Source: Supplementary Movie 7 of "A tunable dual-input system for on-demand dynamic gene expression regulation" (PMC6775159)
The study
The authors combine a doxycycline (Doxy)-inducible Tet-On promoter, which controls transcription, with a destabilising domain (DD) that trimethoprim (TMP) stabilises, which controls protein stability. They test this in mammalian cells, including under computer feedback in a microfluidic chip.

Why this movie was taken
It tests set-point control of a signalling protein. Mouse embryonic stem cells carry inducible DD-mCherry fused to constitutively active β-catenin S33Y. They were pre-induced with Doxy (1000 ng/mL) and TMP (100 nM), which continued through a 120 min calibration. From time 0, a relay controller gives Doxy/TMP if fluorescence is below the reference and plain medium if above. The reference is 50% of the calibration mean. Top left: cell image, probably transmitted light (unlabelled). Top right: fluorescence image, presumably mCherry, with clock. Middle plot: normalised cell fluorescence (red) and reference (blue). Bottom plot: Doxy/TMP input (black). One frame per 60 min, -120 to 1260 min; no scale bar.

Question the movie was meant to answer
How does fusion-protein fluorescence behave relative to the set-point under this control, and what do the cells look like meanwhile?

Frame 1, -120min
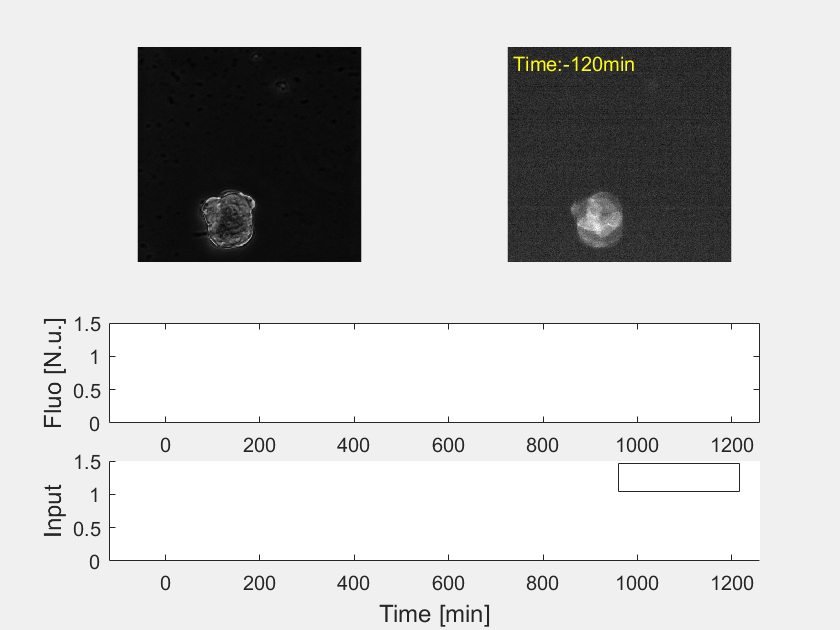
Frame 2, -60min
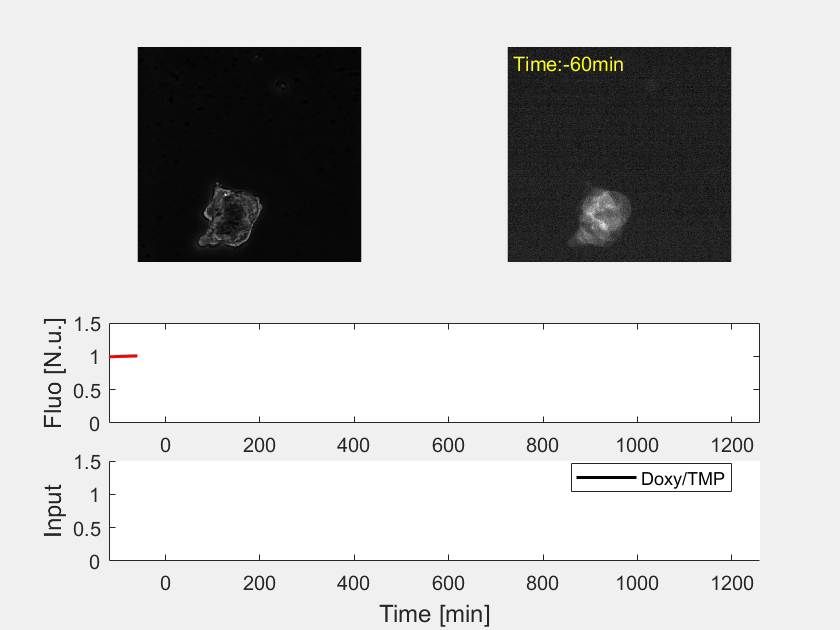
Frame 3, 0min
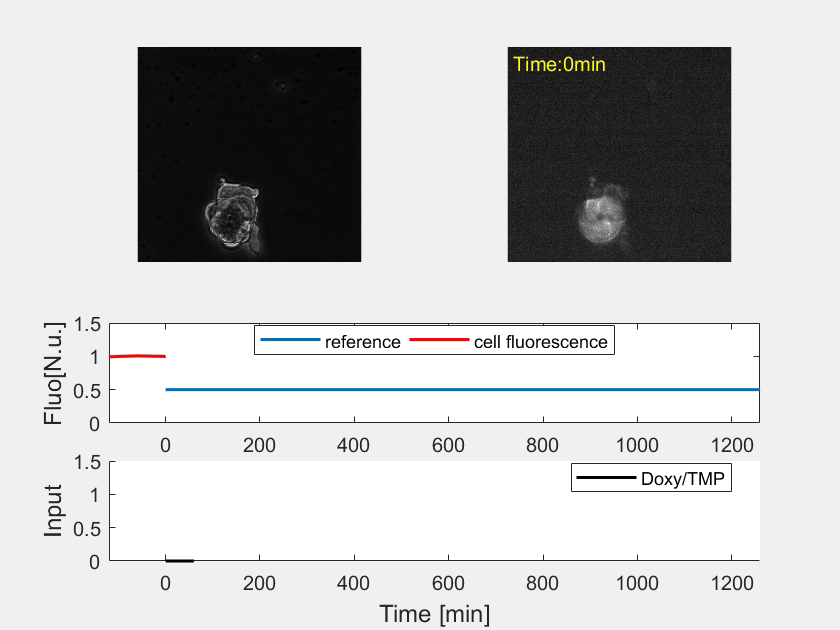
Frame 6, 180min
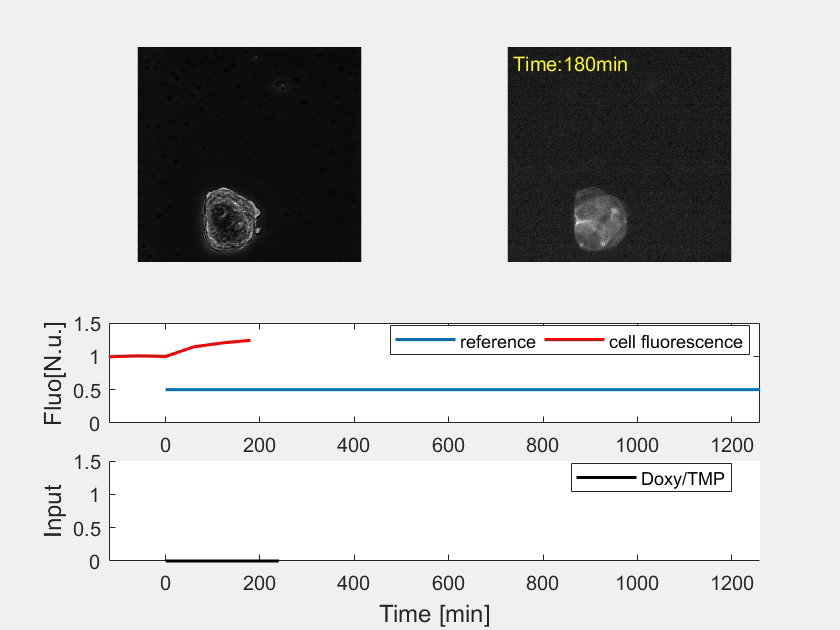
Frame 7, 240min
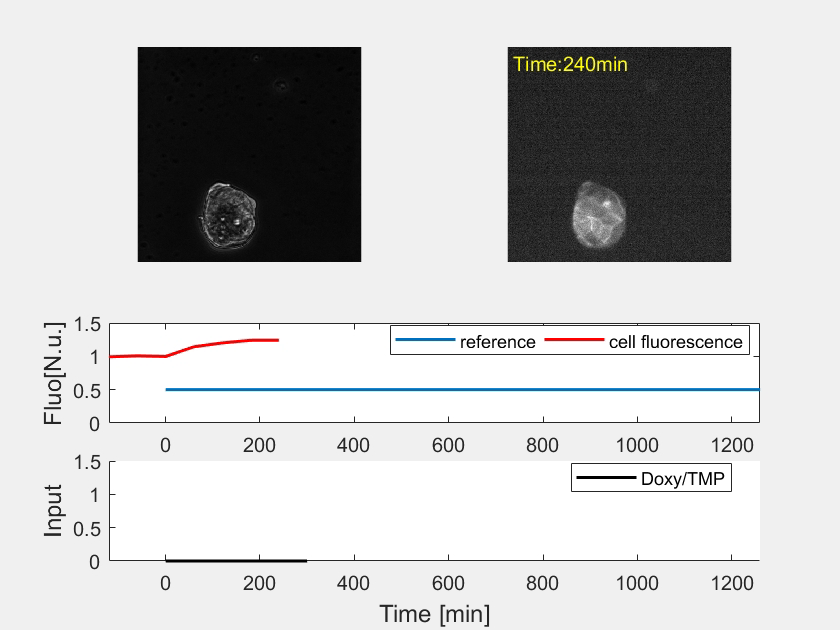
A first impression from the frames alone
MCherry starts rising at the moment the drugs are withdrawn. The trace is flat from -60 to 0 min, then bends upward in the first hour after the switch and decelerates to about 1.24 by 180 min. Pre-existing maturation or incomplete induction should have produced a rise before time 0 too, so leftover mRNA and maturation do not readily explain the timing. Inference: the switch itself may act on the cells or the measurement, through medium exchange, swapped inputs, altered flow or focus, or relief of a drug-related burden on expression. A chance coincidence with compaction is also possible.

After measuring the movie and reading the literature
Apparent glow jump at drug removal mostly outline-driven
In one stem-cell colony the average glow seems to start rising exactly when the inducing drugs are removed, but its total glow was already climbing at least as fast before removal, and a swelling and then shrinking of the measured colony outline made the average look flat and then bend upward.

What could not be tested comes first: there are no raw images, z-stacks, mock switches, tracer channel or replicates of this run, and the authors' masks are not shown. Everything below about this dose rests on one colony.

Embryonic stem cells carrying an inducible fluorescent beta-catenin were kept in both drugs, then given plain medium at time 0. The plotted signal is flat before and climbs after: 1.01, 1.00, 1.15, 1.20, 1.24 from -60 to 180 min. The same bend is printed in Supplementary Fig. 4f. The first reader inferred that the switch may act on cells or measurement, since leftover message or maturing protein should have raised the signal earlier too.

The panel appears rescaled frame by frame, so I used background noise as the ruler. Mean signal in a phase outline then matches the authors' trace in 5 of 5 mask settings (r = 0.95-0.99), and the method recovers the real fall in Movie 8. Total fluorescence, however, rises about 9% per hour before the switch and 5% after, with no acceleration at time 0 in 6 of 6 masks. The outline expands as dim protrusions spread until time 0, then contracts. The area term is as large as the bend, or larger, in 6 of 6 masks. The paper's readout is mean intensity inside a dilated phase-edge mask, so it is exposed to this.

Three results go against me. Contraction itself is mask-dependent, from 1% to 9%. Plotted trace times area, which avoids the noise ruler, rises before 0 in 5 of 5 settings but accelerates at 0 in 4 of 5. And Fig. 3b, a run I could not open as a movie, jumps at its own switch, although 0 of 5 opened movies do. A debris check for ruler drift was too noisy to decide; focus and position were steady.

One overlooked figure matters. This line is dimmer at 1000 than at 100 ng/mL Doxy, so washing out a supersaturating dose could raise expression. That would fit the lack of a rise in Movie 8, but not a total that was already climbing beforehand.

So the bend is seen; that the switch triggered it is not supported. Outline change over a continuing rise is the best account, about 75%. Why the outline contracted, and what feeds the rise (leftover drug or message, maturation, slow turnover, growth), is untested. The nearest paper opened shows that widefield averages depend on colony geometry in bacteria; here the same caution applies to an apparent event time.

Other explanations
1. Expression boosted as a supersaturating drug is washed out: about 8% as cause of the bend. For: in Supplementary Fig. 4g this line is DIMMER at 1000 than at 100 ng/mL Doxy (median 1257 versus 2054, both with 10 uM TMP), so falling drug could raise expression, and Movie 8, starting at 100 ng/mL, does not rise. Against: total does not accelerate at 0 (6 of 6 masks). It could still feed the later rise.
2. Medium exchange, flow, lamp or focus step: about 10%. For: Movie 2 jump. Against: fixed debris keeps its phase sharpness (0.38-0.41 in 10 frames) and the field moves no more than about 0.2 px. Lamp changes are not tested well. Flow may have caused the retraction.
3. Swapped or failed input: about 3% for the bend; open as a reason for the failure to fall. The green tracer channel is not shown.
4. Colony thickening raising projected brightness: overlaps with the preferred account; not separable without z-stacks.
5. Chance of timing: contraction of one colony at hourly sampling may simply coincide with time 0; compatible with the preferred account.
Leftover inducer, message and maturation were dismissed by the first reader because nothing rose before 0; total did, so they stay open for the steady rise.

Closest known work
PMC6775159 (source, opened): plots the same trace; does not comment on the bend or on mask area.
PMC11368818 (opened): nearest other paper. In widefield imaging of bacteria, mean cell intensity depends on colony size and on the outline used. Same: brightness averages depend on geometry. Differs: microbes, no drug switch, no feedback control. What is left as new is only this instance: an outline change that sets an apparent event time in a feedback-control readout.
PMC5802385 (search opening only): mCherry fusion maturation in yeast. PMC9605644 (search opening only): segmentation of mammalian cells in chips.
Fracassi et al. 2016, cited for the segmentation, was not found in the open collection.

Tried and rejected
Raw panel brightness: rejected, apparent per-frame stretch. Bright-core mean shows no flat-then-rise: 1.01, 0.99, 1.09, 1.06, 1.04, 0.99. Debris as brightness reference: too faint to decide. Trace x area as a ruler-free check: supports a pre-switch rise in 5 of 5 mask settings but accelerates at 0 in 4 of 5, so it is not clean support. My first statement that no other run jumps at the switch was too wide: Fig. 3b does. Searches for a rise on drug withdrawal gave no direct match.

